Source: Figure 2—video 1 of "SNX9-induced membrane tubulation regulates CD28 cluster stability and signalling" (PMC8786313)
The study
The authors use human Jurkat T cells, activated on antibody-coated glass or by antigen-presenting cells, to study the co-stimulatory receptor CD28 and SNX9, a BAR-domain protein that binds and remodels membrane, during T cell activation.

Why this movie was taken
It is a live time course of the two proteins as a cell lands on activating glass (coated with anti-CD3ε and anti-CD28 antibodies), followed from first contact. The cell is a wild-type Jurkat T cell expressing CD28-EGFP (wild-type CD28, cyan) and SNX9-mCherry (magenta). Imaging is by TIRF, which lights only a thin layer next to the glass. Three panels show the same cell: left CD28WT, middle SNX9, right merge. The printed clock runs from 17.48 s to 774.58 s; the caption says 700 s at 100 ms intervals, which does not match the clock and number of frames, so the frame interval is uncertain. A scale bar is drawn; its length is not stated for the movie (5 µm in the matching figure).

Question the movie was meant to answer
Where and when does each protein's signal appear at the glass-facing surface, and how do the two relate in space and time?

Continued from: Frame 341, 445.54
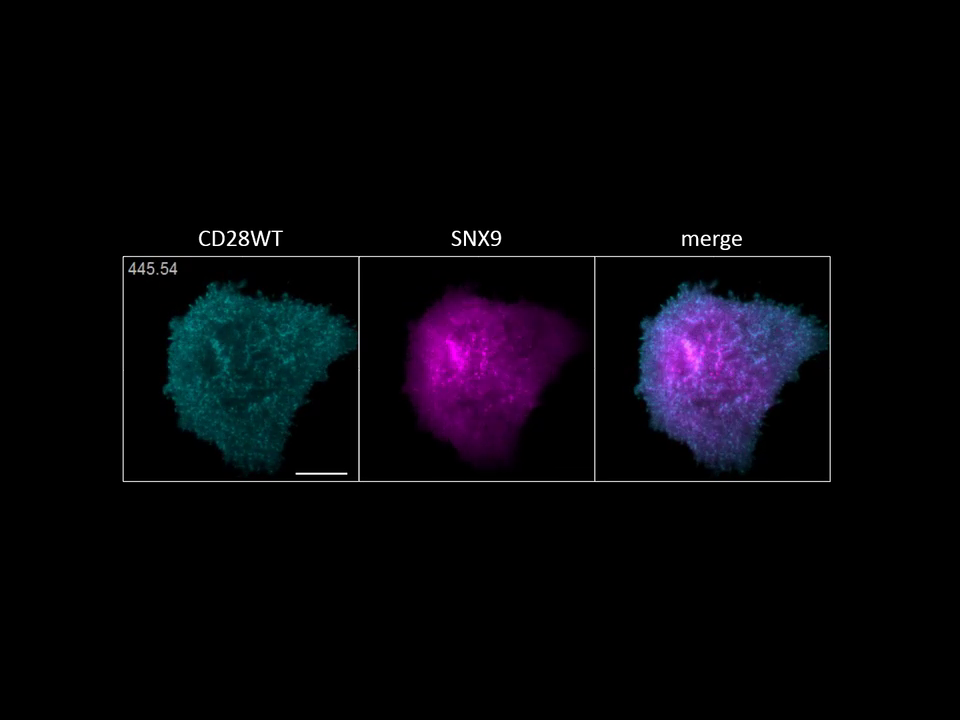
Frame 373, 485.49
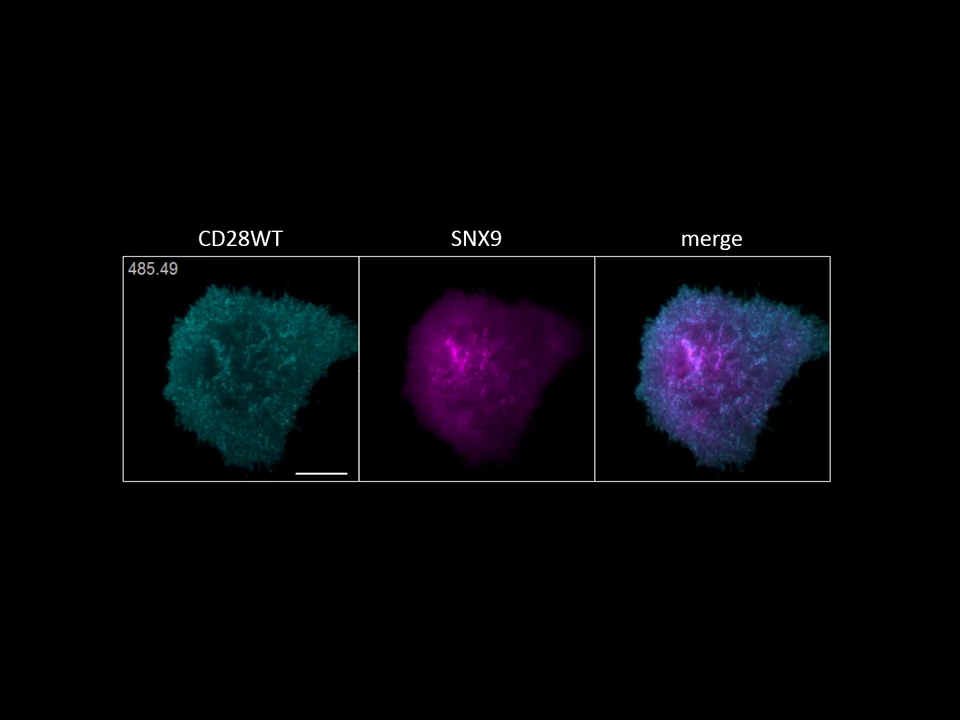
The T cell leaves most of its visible SNX9 assemblies in place while the surrounding SNX9 haze keeps falling, mainly until about 465 s and little after that. The two pools therefore behave differently: the haze is probably cytosolic or loosely bound SNX9 leaving the TIRF layer, and the rest is held on membrane. Bleaching alone would not explain the selective loss.

SNX9 narrows onto the CD28-rich ridge, and by about 465-470 s its dots line up along the neighbouring CD28 strand as a nearly continuous row, still present at 485 s. This strengthens the overlap noted earlier, although SNX9 dots just below the strand still lack clear CD28 partners. SNX9 is probably bound to folds or tubules carrying CD28, but direct binding is not shown. The ridge and strand stay in place, so no CD28 uptake is visible.

Next to the ridge, CD28 remains sparse where SNX9 haze persists. The footprint holds, with only fine spikes turning over at the upper rim.

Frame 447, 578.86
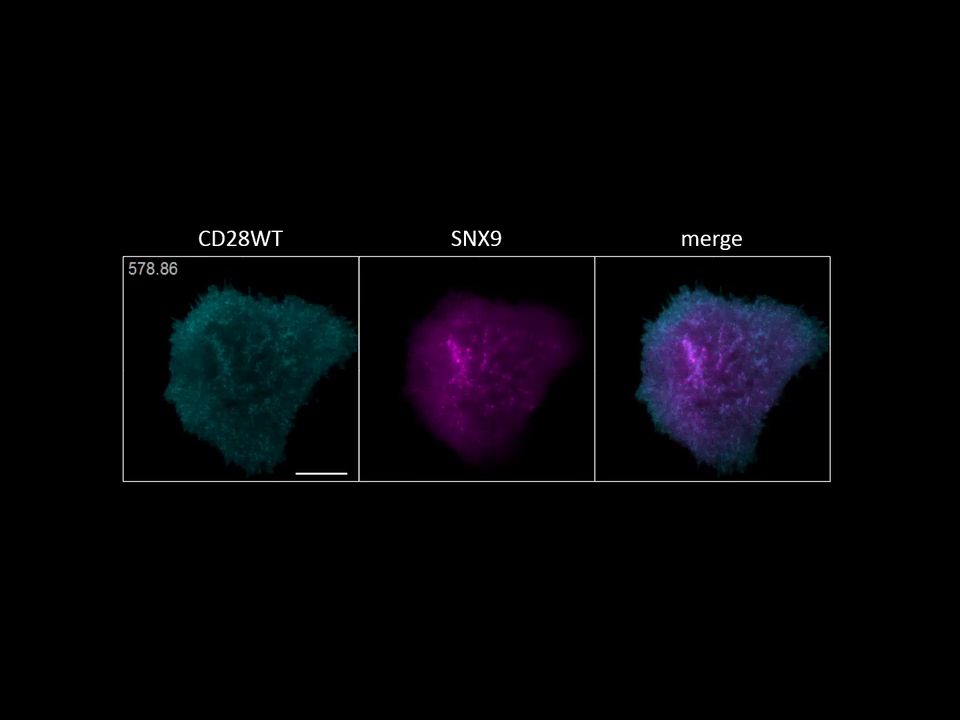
The T cell keeps SNX9 on the central membrane structures it marked earlier, and their match with CD28 becomes closer. SNX9 persists on the ridge, and from about 505-530 s it also picks out the forked lower end and lines of dots along the neighbouring CD28 strands, which now read as parts of a branching network. New SNX9 dots appear around 485-545 s at CD28-rich spots and stay, and by 579 s most central dots sit on local CD28 maxima. Stable folds or tubules containing CD28, with SNX9 bound to their curved surface, fit better than brief pit scission, though their depth cannot be seen here. The haze drifts only slowly downward.

CD28 also declines gradually, more in the centre than at the rim. Bleaching should be similar across the contact unless fresh CD28 reaches the rim, so central lifting or uptake could add to it, but neither is shown. The sharper dimming at about 575 s is uniform and brief, an imaging step rather than a response of the cell.

The footprint holds, but from about 530 s the upper rim stands out as a spiky CD28-bearing fringe with little SNX9, probably thin membrane holding little cytoplasm.

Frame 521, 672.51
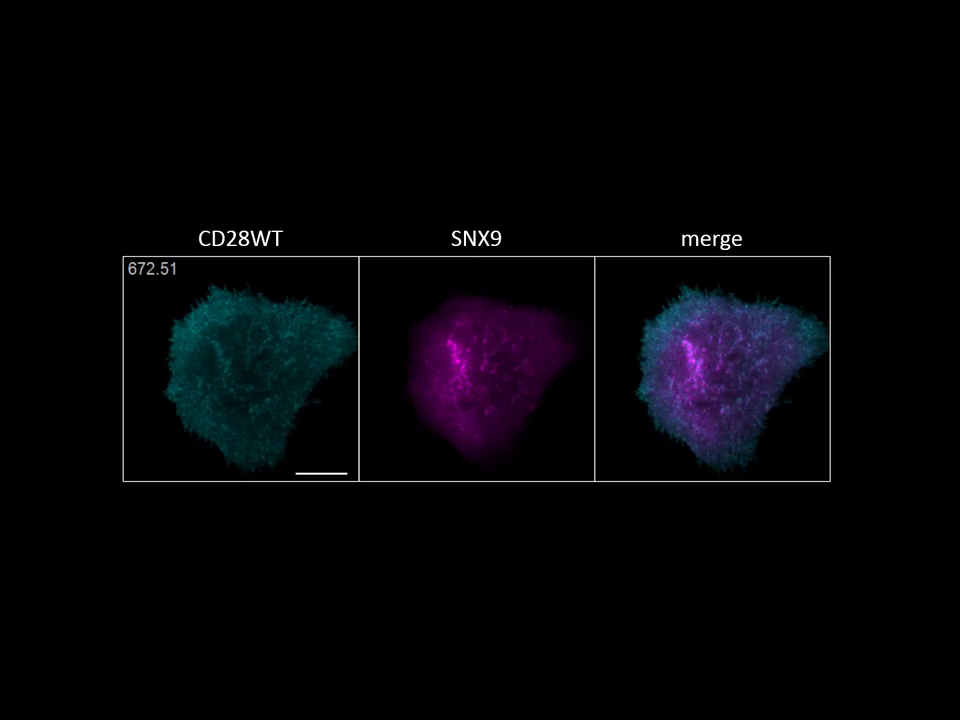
The T cell keeps its footprint and its branched SNX9 network, and loads more SNX9 onto the upper part of it. SNX9 along the old ridge gains contrast, by about a third over its surroundings, and becomes a beaded tract with bright spots at fixed places. The ridge's forked lower end stays visible throughout, and along the neighbouring CD28 strand a row of SNX9 dots joined by finer lines keeps about the same prominence. Many dots occupy the same sites for this whole interval, and most sit on local CD28 maxima.

Structures that last for minutes fit stable folds or tubules carrying both proteins better than a series of scission events. SNX9 that increases on the ridge while average SNX9 across the contact barely changes is probably moving onto membrane, although a fold drawing closer to the glass could also brighten it. No CD28-SNX9 structure is seen moving away, so uptake is not shown.

SNX9 haze weakens slightly on the flank opposite the ridge but persists beside and below the ridge, where small dots remain. Cytoplasm or SNX9 binding is probably biased toward that side.

The rim still bears CD28-marked, SNX9-poor spikes, and a thin fibre outside the lower flank, visible from about 626 s, may be a retraction fibre.

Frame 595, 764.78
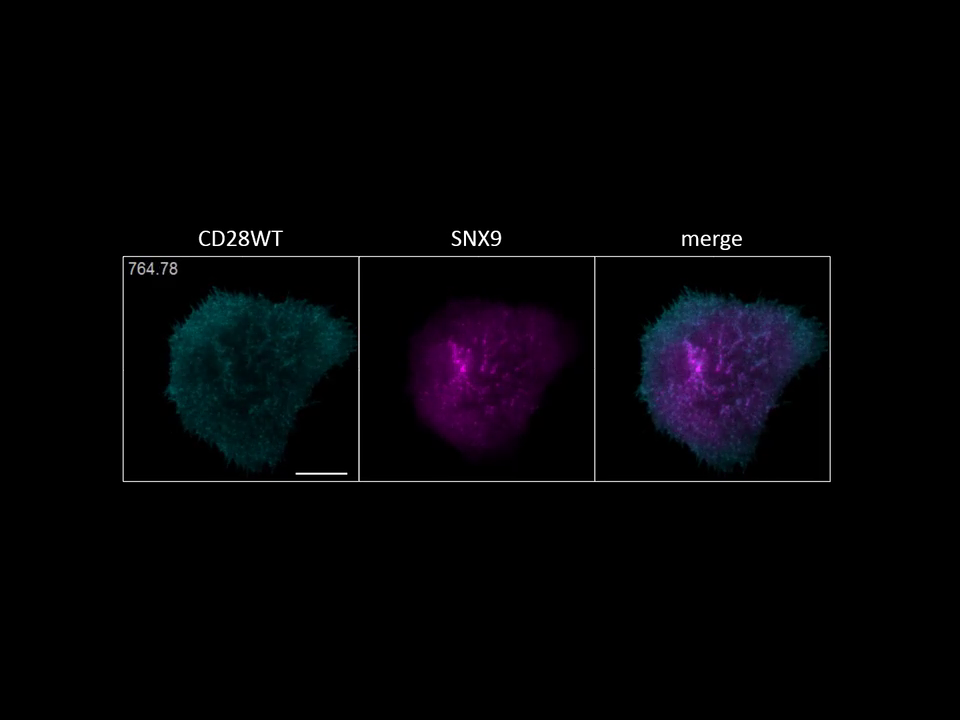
The T cell shifts SNX9 down its persistent network without rebuilding it. SNX9 contrast on the upper ridge falls by about a quarter while it grows at the junction where the lower arms meet, which becomes the brightest site from about 730-745 s and remains so at 765 s. The forked arms stay in place, and dots and fine lines along the neighbouring CD28 strands become only slightly more prominent. Central SNX9 dots still lie mostly on local CD28 maxima.

Because the tracks themselves hardly move, SNX9 is probably redistributing along standing CD28-containing folds or tubules, perhaps as their curvature or lipid content changes. A local tilt that brings the junction closer to the glass could give the same pattern, but CD28 at the junction does not brighten to match. No CD28-SNX9 carrier is seen leaving, so uptake remains unproven.

SNX9 haze draws back from the upper rim beside the ridge, losing nearly half its signal there while CD28 falls by only about a seventh, which leaves a wider CD28-marked, SNX9-poor margin. Cytoplasm is probably receding there while thin membrane stays attached.

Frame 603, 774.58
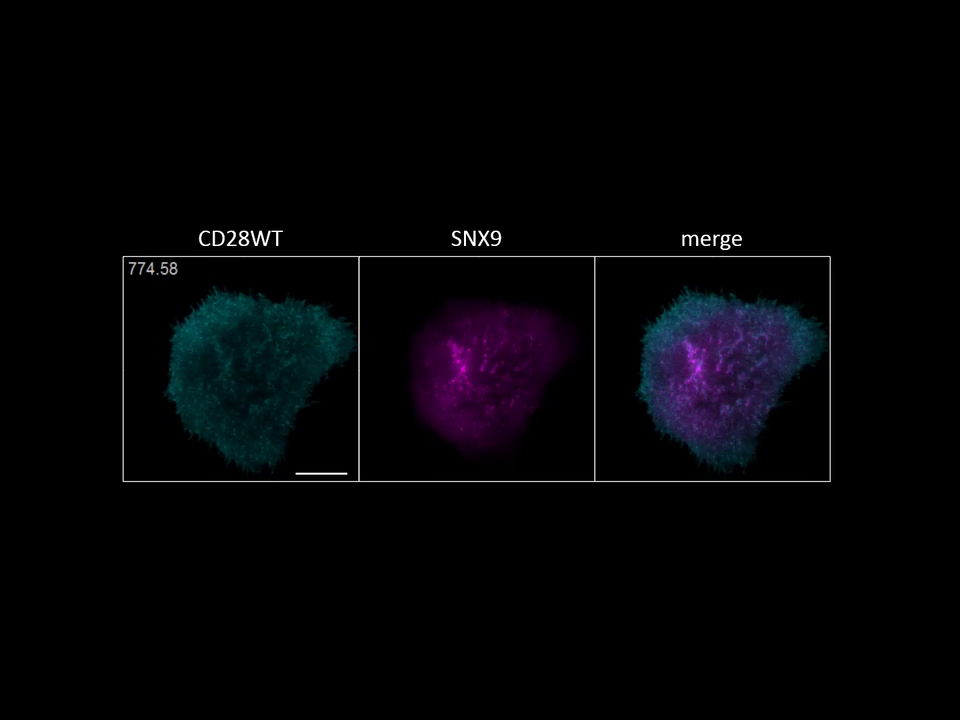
The T cell does not visibly change in these last ten seconds. SNX9 drops by about a tenth at 770-772 s and CD28 rises slightly, but both changes are uniform and match the brightness steps that recur about every 20 s in each signal, so they report imaging rather than SNX9 leaving. The branched SNX9 network stays in place: the ridge's junction remains the brightest site, and dots still line the neighbouring CD28 strands.

Over the whole movie, CD28 marks the contact from first touch and spreads into a broad field of small clusters, then fades more in the centre than at the rim. SNX9 follows mostly as haze, peaks at about 370 s, and falls to about a third of that peak by the end, leaving central ridges and strands that also carry CD28, while the CD28-marked rim holds little SNX9. The central dots first matched CD28 poorly, between about 200 and 400 s, and mostly coincided with it after about 530 s. This fits SNX9 acting on selected curved membrane rather than tracking CD28 everywhere. Direct binding and CD28 uptake are not shown here.

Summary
On activating glass, antibodies engage the T cell receptor complex and CD28. In T cells generally, the resulting signals drive actin-based spreading and receptor clustering, and SNX9 can be recruited from cytosol to curved, phosphoinositide-rich membrane. Here the Jurkat cell touches down in pieces, with CD28 marking two contacts from 0 s and scattered footholds by 17 s. It joins them, spreads until about 180 s, then nearly holds its footprint. CD28 becomes a broad field of small clusters, while its older ridge and strands largely stay put; CD28 then fades, more in the centre than at the rim.

SNX9 follows within seconds, mainly as haze, probably cytosol. It intensifies along the old ridge beside unsettled membrane at 94 s, stands out less there as the gap closes, then forms central dots from about 200 s and an outer band, strong at 310 s. SNX9 at the glass peaks near 370 s and falls by about 60% by 580 s, far more than CD28. This exposes SNX9 on the ridge and strands, probably folds or tubules, as a branched network that persists from about 505-530 s to the end; within it SNX9 shifts from the upper ridge to a junction by about 745 s. Uniform brightness steps of about a tenth recur every 20 s or so in each signal and are not cell behaviour.

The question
Partly answered. CD28 is already present in the first frame (0 s), then across the whole contact, including its rim. SNX9 becomes visible at about 5-10 s, enriches locally by about 55-94 s, and forms lasting central structures after about 200 s. The proteins overlap selectively: at 94 s on the ridge, and from about 465 s on ridge and strands. They separate from about 200 to 400 s, when most central SNX9 dots sit on CD28 no brighter than its surroundings, and late at the rim, which carries CD28 but little SNX9. By 579 s most central dots coincide with local CD28 maxima. SNX9 therefore does not simply follow CD28 density. One cell, without a membrane or cytosol marker, cannot separate recruitment from thicker cytoplasm or folds, and shows neither direct binding nor CD28 uptake.

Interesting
1. The lasting SNX9 ridge and strands lie close to the two large contacts of 0-17 s. First touch may leave folds that later become SNX9 sites. The spatial match is fairly clear, but the causal link is a guess. Test: track many landings with a membrane dye, then use correlative electron microscopy.

2. Central SNX9 dots last for minutes and first lack CD28, but those seen after about 530 s mostly coincide with it. Part of the change comes from new dots appearing at CD28-rich spots. I am fairly sure of the trend, not of its cause: CD28 may collect at SNX9 sites, or SNX9 may settle where CD28 persists. Test: follow dots in many cells, and compare SNX9 mutants defective in lipid binding with a membrane marker present.

3. SNX9 haze forms an outer band by 310 s, then recedes from a spiky CD28-bearing rim. Moving cytoplasm or changing phosphoinositides could explain this. The pattern is clear, the mechanism unknown. Test: co-image a soluble fluorescent protein, actin and phosphoinositide sensors, with PI3K or actin inhibition.

